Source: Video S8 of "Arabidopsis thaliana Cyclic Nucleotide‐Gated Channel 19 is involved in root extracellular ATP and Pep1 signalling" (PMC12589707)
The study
The authors ask whether the plasma membrane channel subunit CNGC19 takes part in the calcium responses of Arabidopsis thaliana roots to two damage signals, extracellular ATP and the peptide Pep1. They compare wild-type (Col-0) roots with roots of cngc19-1, a T-DNA insertion loss-of-function mutant, using fluorescence imaging and gene expression measurements.

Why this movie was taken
It is the control-solution recording for the mutant in the Pep1 set of videos, which has Pep1 and control recordings for both genotypes. It shows one representative cngc19-1 root given control solution without Pep1. The root expresses GCaMP3 (green) in the cytosol, a single-colour sensor that is brighter when cytosolic free calcium rises. Single panel, with the root tip towards the bottom. 61 frames; the printed clock runs from 0 to 5 min, so about 5 s per frame. Scale bar 250 µm. The composition of the control solution and the moment it was applied are not given in the main text.

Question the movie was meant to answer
Does the calcium signal in a mutant root change after control solution is applied, and if so, when and where?

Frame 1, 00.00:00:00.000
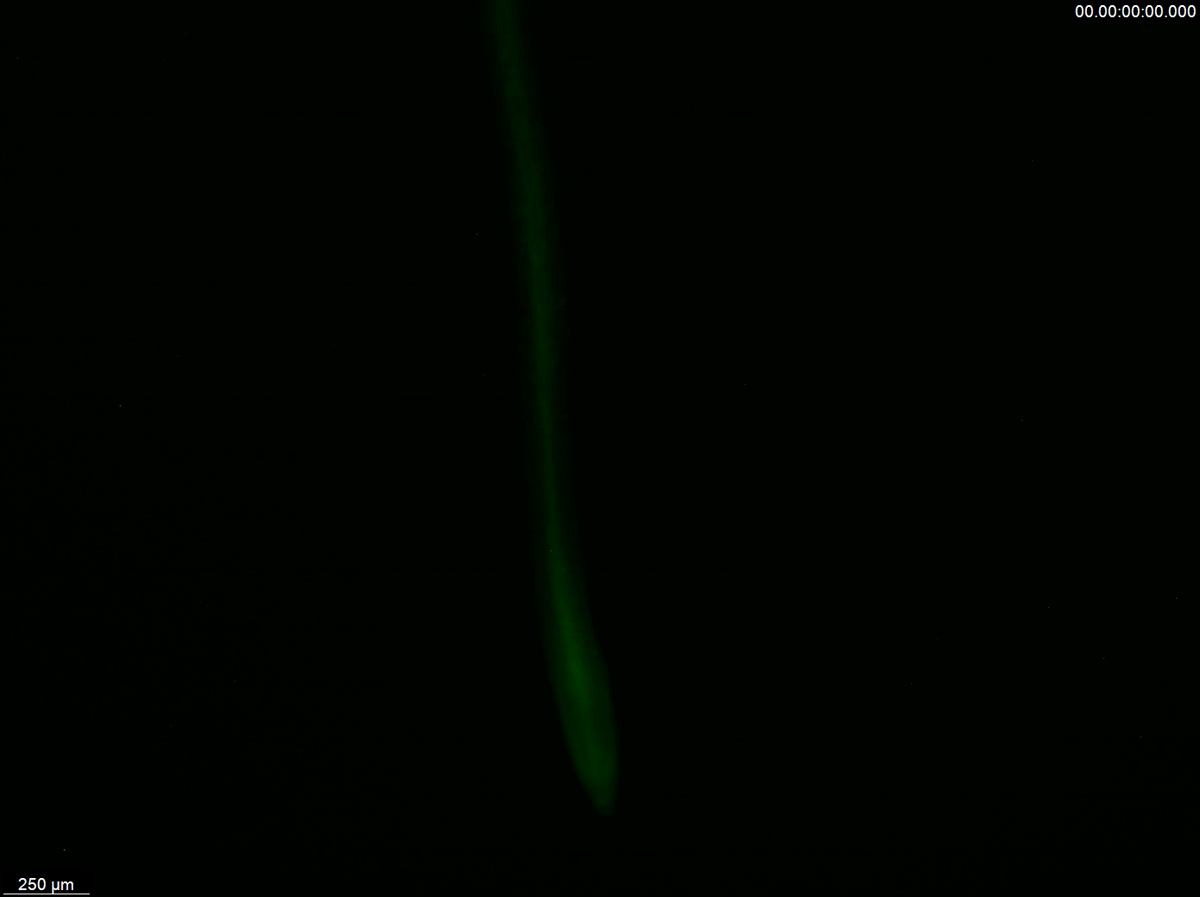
The cytosol of this cngc19-1 root shows no large calcium signal at the start: GCaMP3 is dim from the tip up into the older root, with no bright patch or front. How close this is to rest cannot be read from one frame of a single-colour sensor. Plant cells normally hold cytosolic free calcium around 100 nM, while the wall and vacuole hold far more, so opening channels for seconds gives a large signal; pumps and exchangers then clear it. In Arabidopsis, Pep1 released by damaged cells is perceived by the receptor kinases PEPR1 and PEPR2 (PMC7369728), which trigger calcium influx. CNGC19, a candidate subunit of the entry pathway, is lost here.

This root gets no Pep1, so the recording asks what adding solution does by itself. Root cells can also answer touch, flow or an osmotic change with calcium, through channels that need not include CNGC19.

GCaMP3 is somewhat brighter along the central axis about 400 µm behind the tip, probably the upper meristem or transition zone, and fainter in the cap and older root. Small, cytoplasm-rich cells, promoter activity and tissue thickness could all produce that pattern without higher calcium. So could calcium that is already raised there. Only change over time within each region will be informative, and this frame alone cannot show whether solution has already arrived.

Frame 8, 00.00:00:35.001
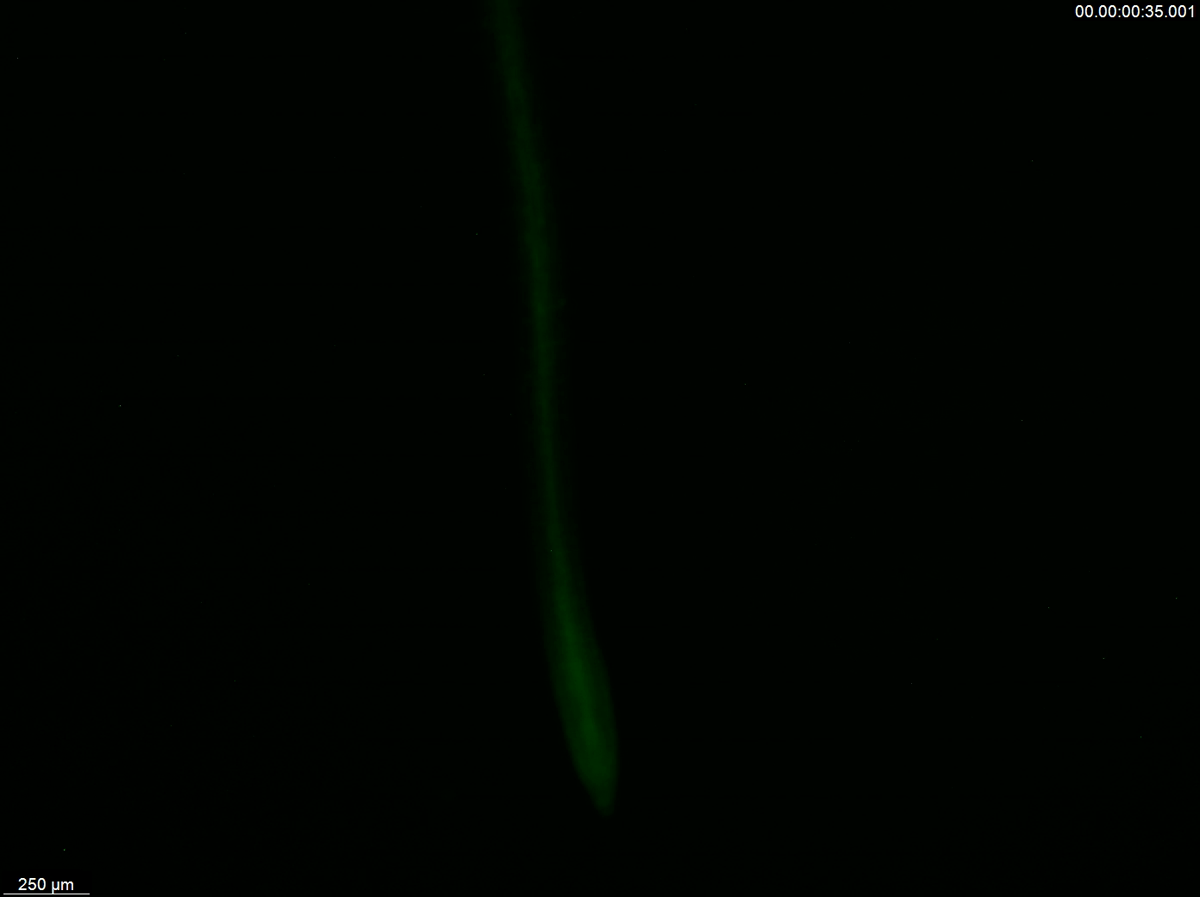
Inner cells of the meristem are probably already raising cytosolic calcium, before anything has disturbed the root. GCaMP3 along the central axis, about 240 to 300 µm behind the tip, starts to climb at about 15 to 20 s and is roughly a third brighter by 35 s. The rise stays in a core strand, so developing vascular tissue is a likely source. The streak farther back, near 440 µm, fades by about 8% over the same time. The cap and outer layers hold steady, and the older root beyond about 900 µm changes by only a few per cent.

The tip does not move and the area outside the root keeps the same brightness, so a push, a lamp change or bleaching fits poorly. A slight internal focus drift is harder to exclude with a single-colour sensor. If this is calcium, entry exceeds removal by a small margin in a few inner cells, without Pep1 and without functional CNGC19. It also looks spontaneous, because nothing in the recording yet suggests that solution has arrived. In other work, meristem cells of growing Arabidopsis roots release calcium inside their nuclei (PMC6814746), so activity without an added stimulus is plausible here.

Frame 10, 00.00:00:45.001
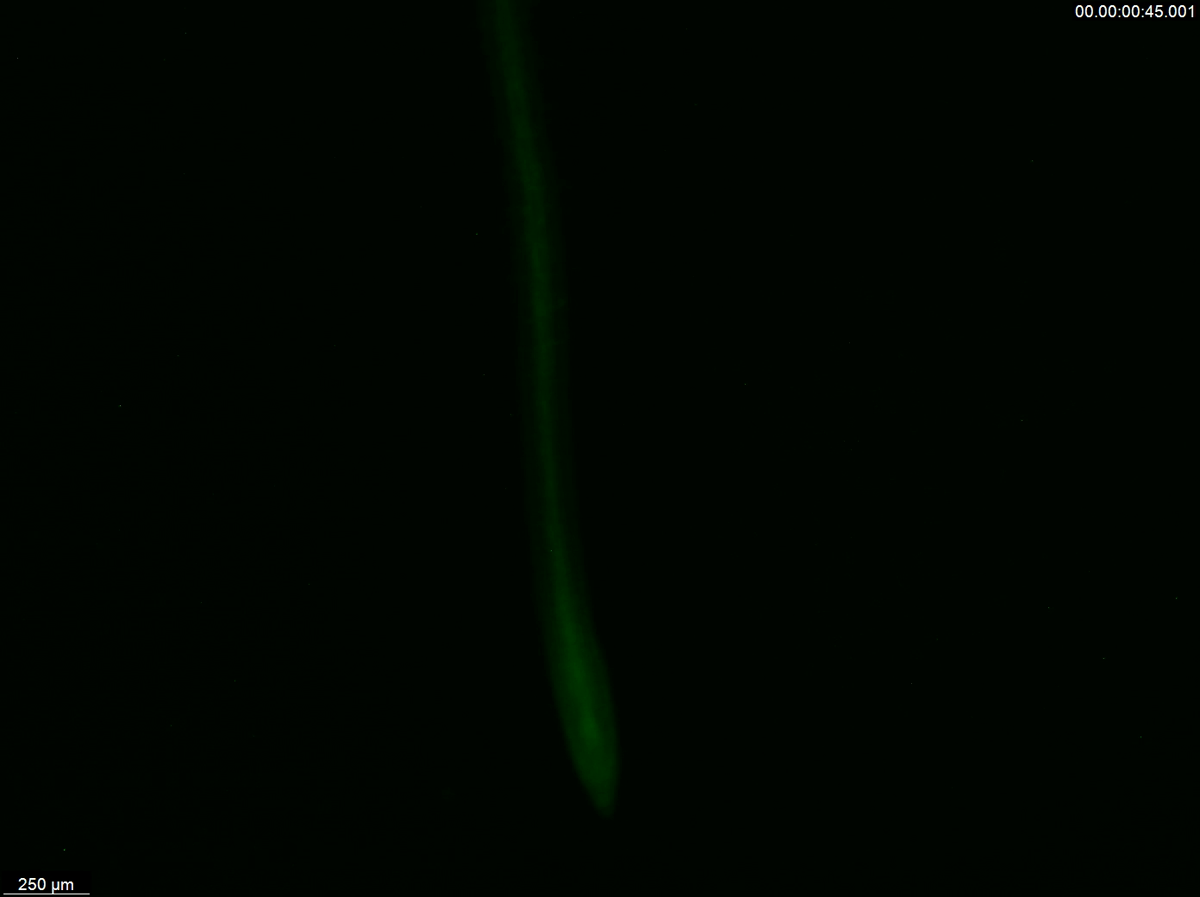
The small calcium rise in the inner meristem continues, still in the same short axial stretch about 260 µm behind the tip. At 40 s GCaMP3 there is about 40% above its starting level, so the rise has now lasted some 25 s and is persistent, not a flicker. The older root shows no travelling front.

At 45 s the whole field brightens in one step, outside the root as well as in it, which calcium in root cells cannot cause. The root's edges look slightly broader, yet the root has hardly moved. In the paper's other Pep1 and control recordings a similar one-frame brightening comes at 50 s, just before those roots shift, change brightness or respond. It therefore probably marks the solution being added, although the movie does not label it.

Part of the patch's extra brightness at 45 s comes from this stray light, but the rise was under way well before it. If it is calcium, the episode began without the solution, without Pep1 and without CNGC19, probably as local activity of the inner cells.

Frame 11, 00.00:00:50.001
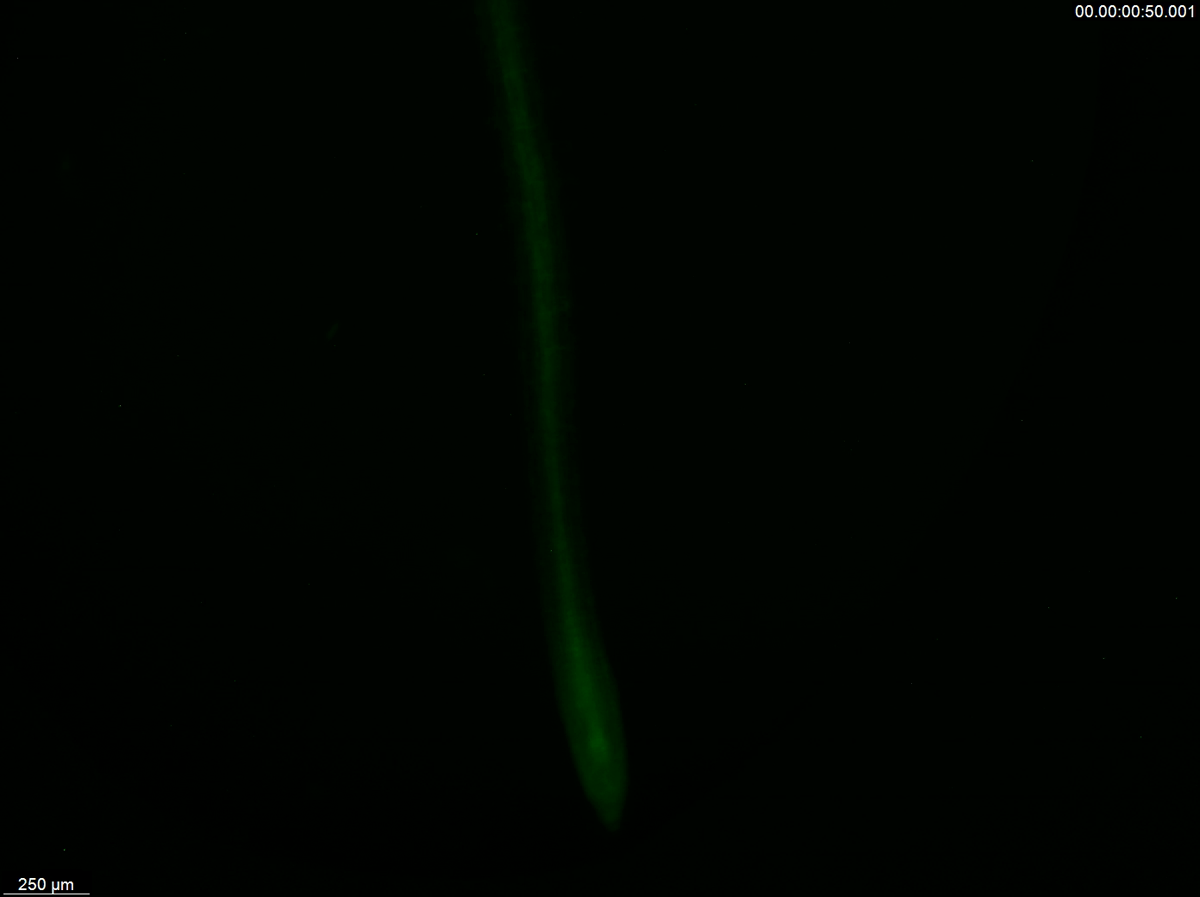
The mutant root has been pushed or pulled, probably by the arriving solution, while the inner meristem carries on with a calcium rise that had already begun. The tip moves about 50 µm in 5 s, while tissue about 1.6 mm back shifts by only about 10 µm. Arabidopsis roots elongate by only a few micrometres per minute, so this is passive displacement. It comes one frame after the whole field flashed, the order also seen in the paper's sister recordings, which places the application at about 45 to 50 s.

The bright patch about 260 µm behind the tip travels with the tissue and is now about 75% above its starting level. It grew before the push, so movement cannot have started it, although a new tilt may now add to it.

The older root, beyond about 1.4 mm, is also 15 to 35% brighter than at 40 s. That may be a small touch or osmotic response, since control drops alone can raise GCaMP3 in Arabidopsis roots (PMC7503278). The wild-type control root shows a similar abrupt step without Pep1. Liquid changing the light path, or a new focus, would look the same. The cap hardly changes and no front is seen.

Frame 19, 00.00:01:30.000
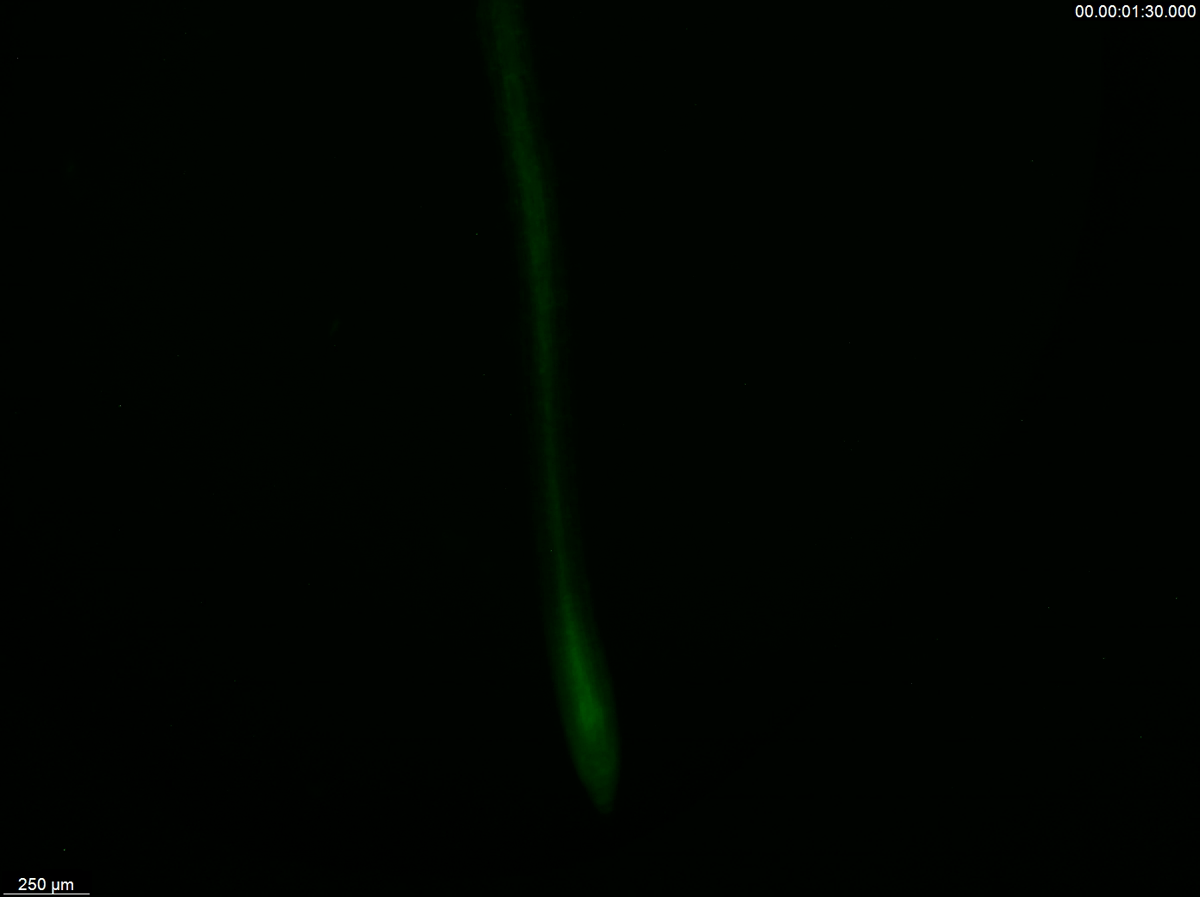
The calcium rise in the inner meristem keeps growing and now spreads back into the probable transition zone. GCaMP3 about 260 to 300 µm behind the tip reaches roughly twice its starting level by 1 min 30 s. A clear gain reaches about 350 µm by 70 s and nearly 500 µm by 80 to 85 s. The cap changes little, so brighter illumination of the whole field cannot explain it.

The older root gains too, away from the patch: between about 1.5 and 2 mm from the tip it brightens by roughly another 10 to 20% after the solution probably arrived, while the tissue between, about 600 to 800 µm back, dims slightly. No front links the two bright regions. Total light across the older root rises as well, which sharper focus alone would not give, so a small separate calcium rise there is possible.

The tip also drifts back toward the older root by about 60 µm, probably passive settling or tilt after the displacement, and part of either gain may be optical.

If these are calcium, neither needs Pep1 or CNGC19. The older-root gain could answer bending, flow or an osmotic change. The meristem rise began before the displacement, so the solution may have strengthened it but did not start it.

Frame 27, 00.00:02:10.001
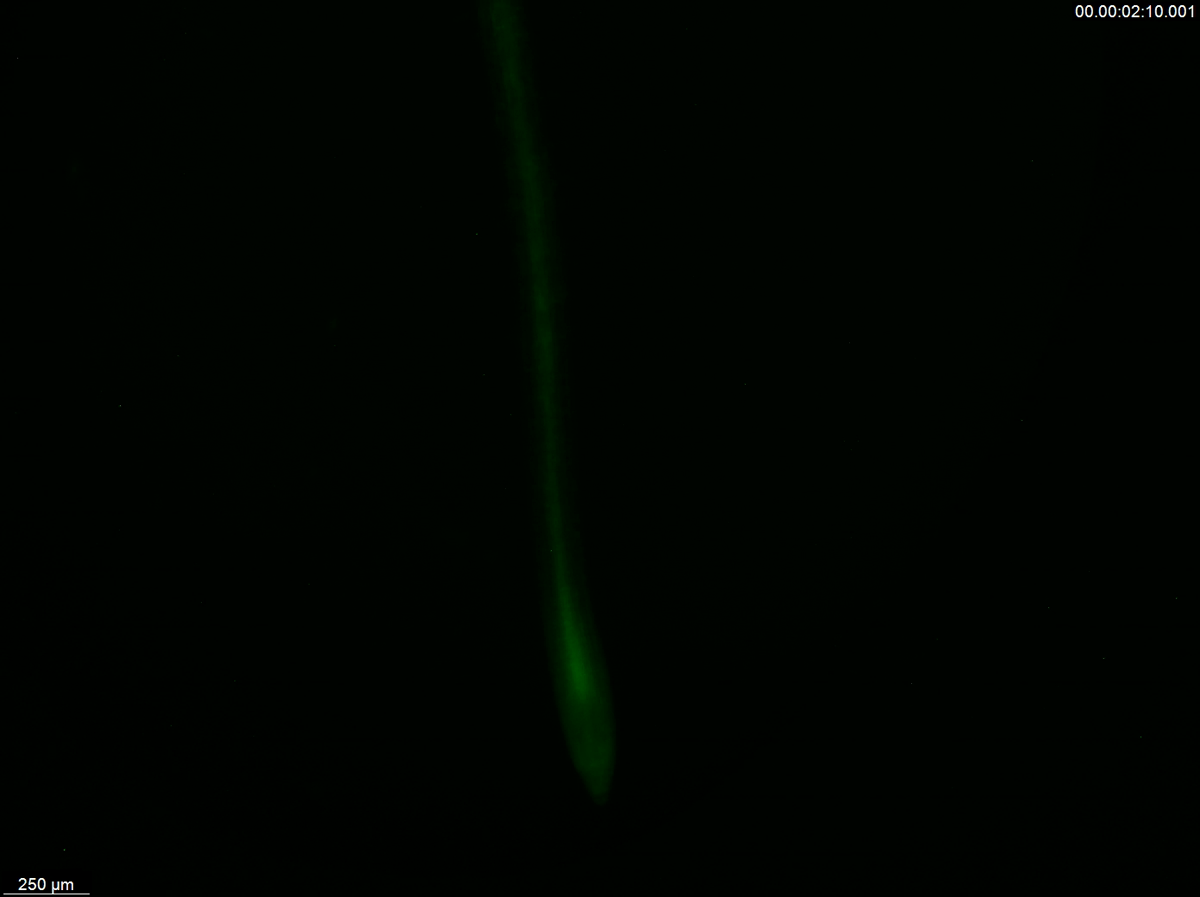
The raised calcium in the inner tissue shifts toward the older root: it clears on its tipward side while it still grows farther back. The brightest GCaMP3 moves from about 280 to 390 µm behind the tip in 40 s, most of that by 1 min 50 s, when the patch also peaks. By 2 min 10 s the tissue at 200 to 240 µm is already a little below its starting level.

If this is calcium, cells nearer the tip are clearing it by pumps and exchangers while cells at the probable transition zone take it up in turn. The pace, about 3 µm/s, is far below the hundreds of µm/s of salt-triggered root waves in other work, so a slow cell-to-cell spread or staggered local activity would fit better than a fast self-propagating wave.

The older root loses its earlier gain in the same interval, starting about 2 mm from the tip at about 1 min 35 s and reaching about 1.6 mm some 10 s later. A brief response to the solution would decline like this, but a slowly settling root could too.

The tip also drifts about 25 µm further back. That is too little to carry the patch passively. Continued tilt could slide the focal plane along the axis. None of this needs Pep1 or CNGC19.

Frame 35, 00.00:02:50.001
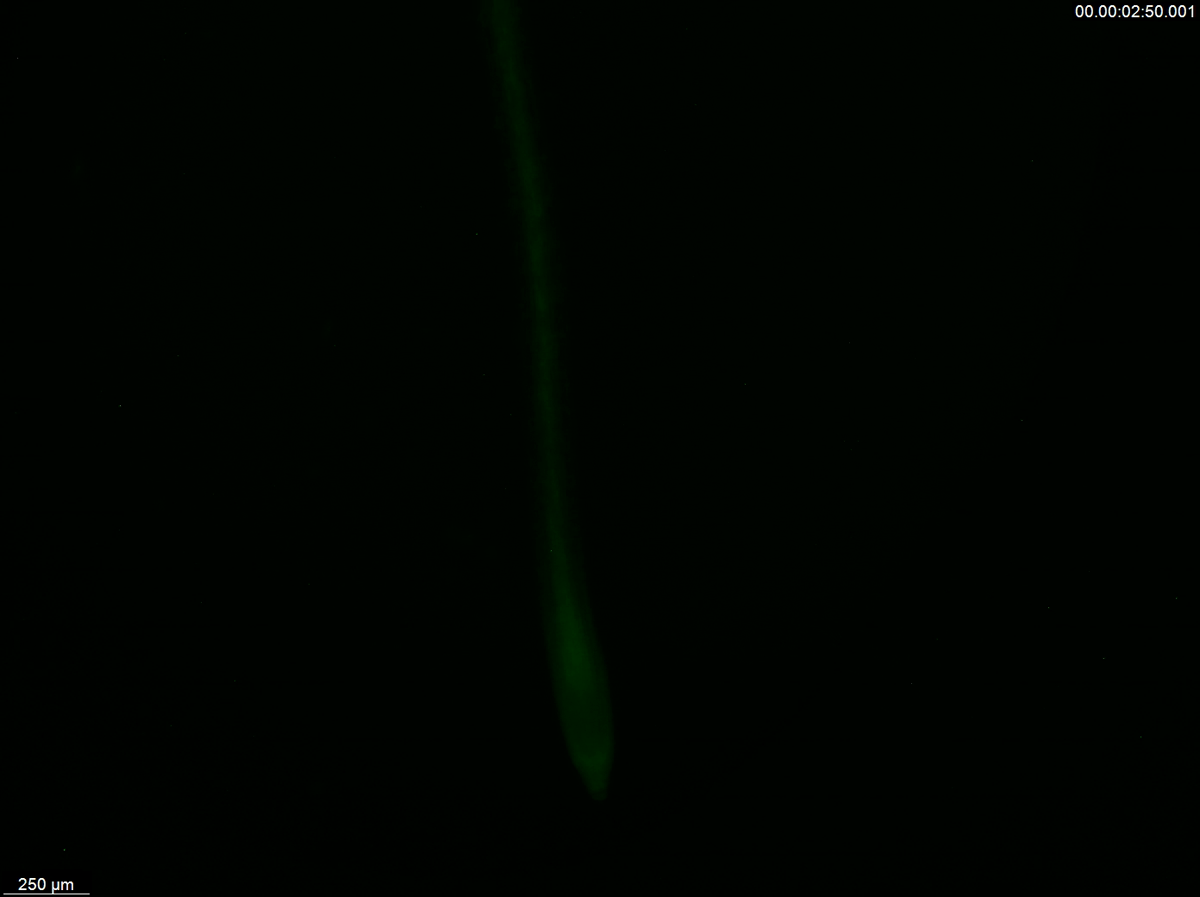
The inner cells of the meristem and probable transition zone end their calcium rise and then drop below where they began. GCaMP3 in the axial patch fades steadily. The tissue about 270 µm behind the tip is back at its starting level by about 2 min 15 s and that at 400 to 500 µm by about 2 min 40 s. If this is calcium, influx has dropped below removal, with plasma membrane and ER pumps and vacuolar exchangers probably clearing the cytosol. The whole episode, from about 15 to 20 s, lasted roughly 140 s, and its recovery would not require CNGC19.

The loss is not confined to the patch. By 2 min 50 s the root from about 350 to 1200 µm is 20 to 30% dimmer than at the start, while the cap has changed little. So the level at the start may not have been true rest, or something else is lowering the signal. Bleaching should act everywhere and from the beginning, yet the decline comes late and spares the cap. Focus loss should spread the light, yet the total light across the root falls too. A change in the liquid around the root, or in cell pH, remains possible.

The patch moves back only slightly and no new bright zone forms behind it. The tip is nearly still.

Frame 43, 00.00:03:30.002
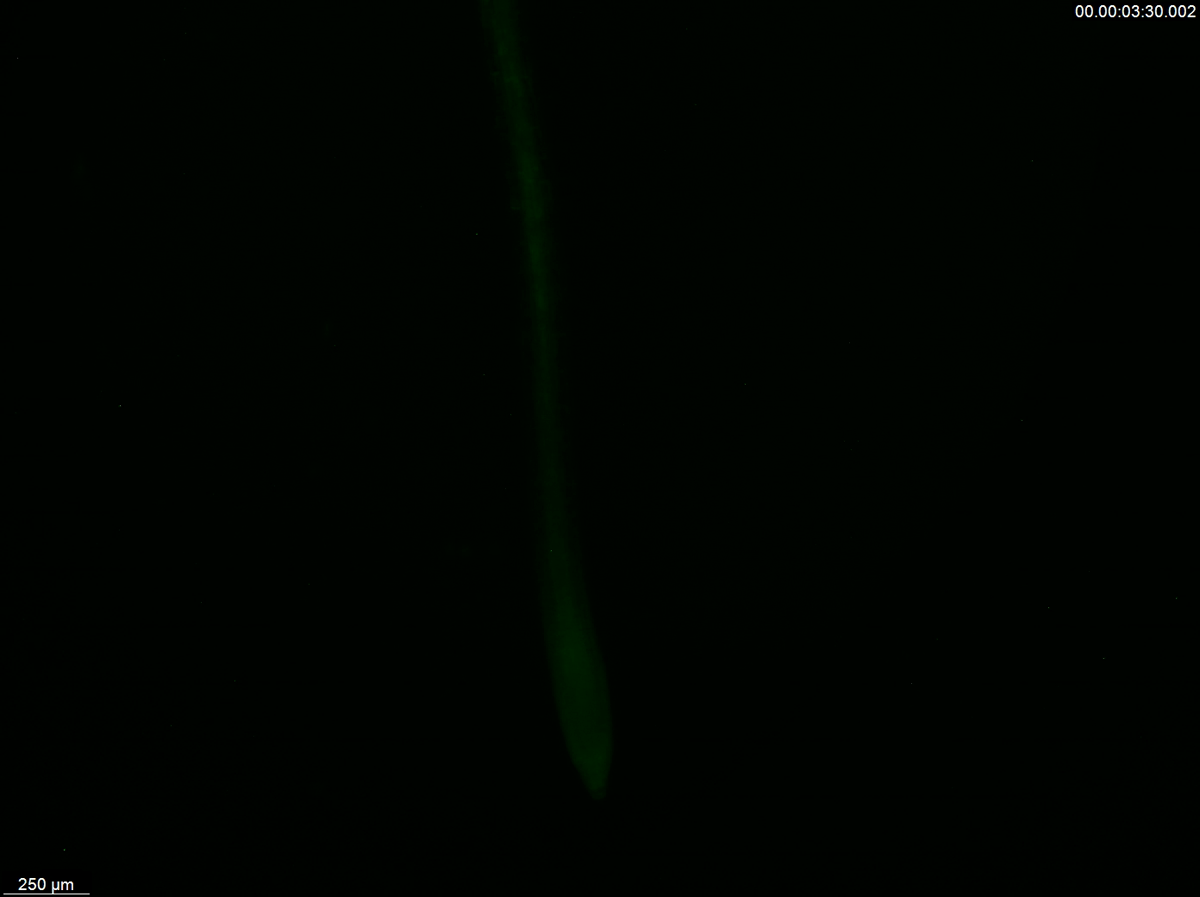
The root end keeps losing signal until calcium, if that is what is read, looks close to even and lower than at the start. The axial GCaMP3 patch is still recognisable until about 3 min 10 s, then blends into the surrounding tissue, with no second rise in the cap or outer layers. By 3 min 30 s the former patch region is about 40% below its starting level and the root from about 600 to 1200 µm about half of it, while the cap is down by less than a fifth.

A fall of calcium to a lower resting level in those cells is one reading: they may have been mildly active when recording began. The wild-type control root ends its recording near its starting brightness, so ordinary bleaching is an unlikely explanation if the exposures matched. Thicker liquid, or a change in cell pH acting on the sensor, could also dim part of a root.

The tip is almost still, so renewed displacement is not driving the fade. The root just behind the transition zone looks broader and more blurred, so a slow focus change contributes there. Tissue about 1.6 to 1.7 mm from the tip stops dimming and recovers slightly, too faintly to call a calcium response.

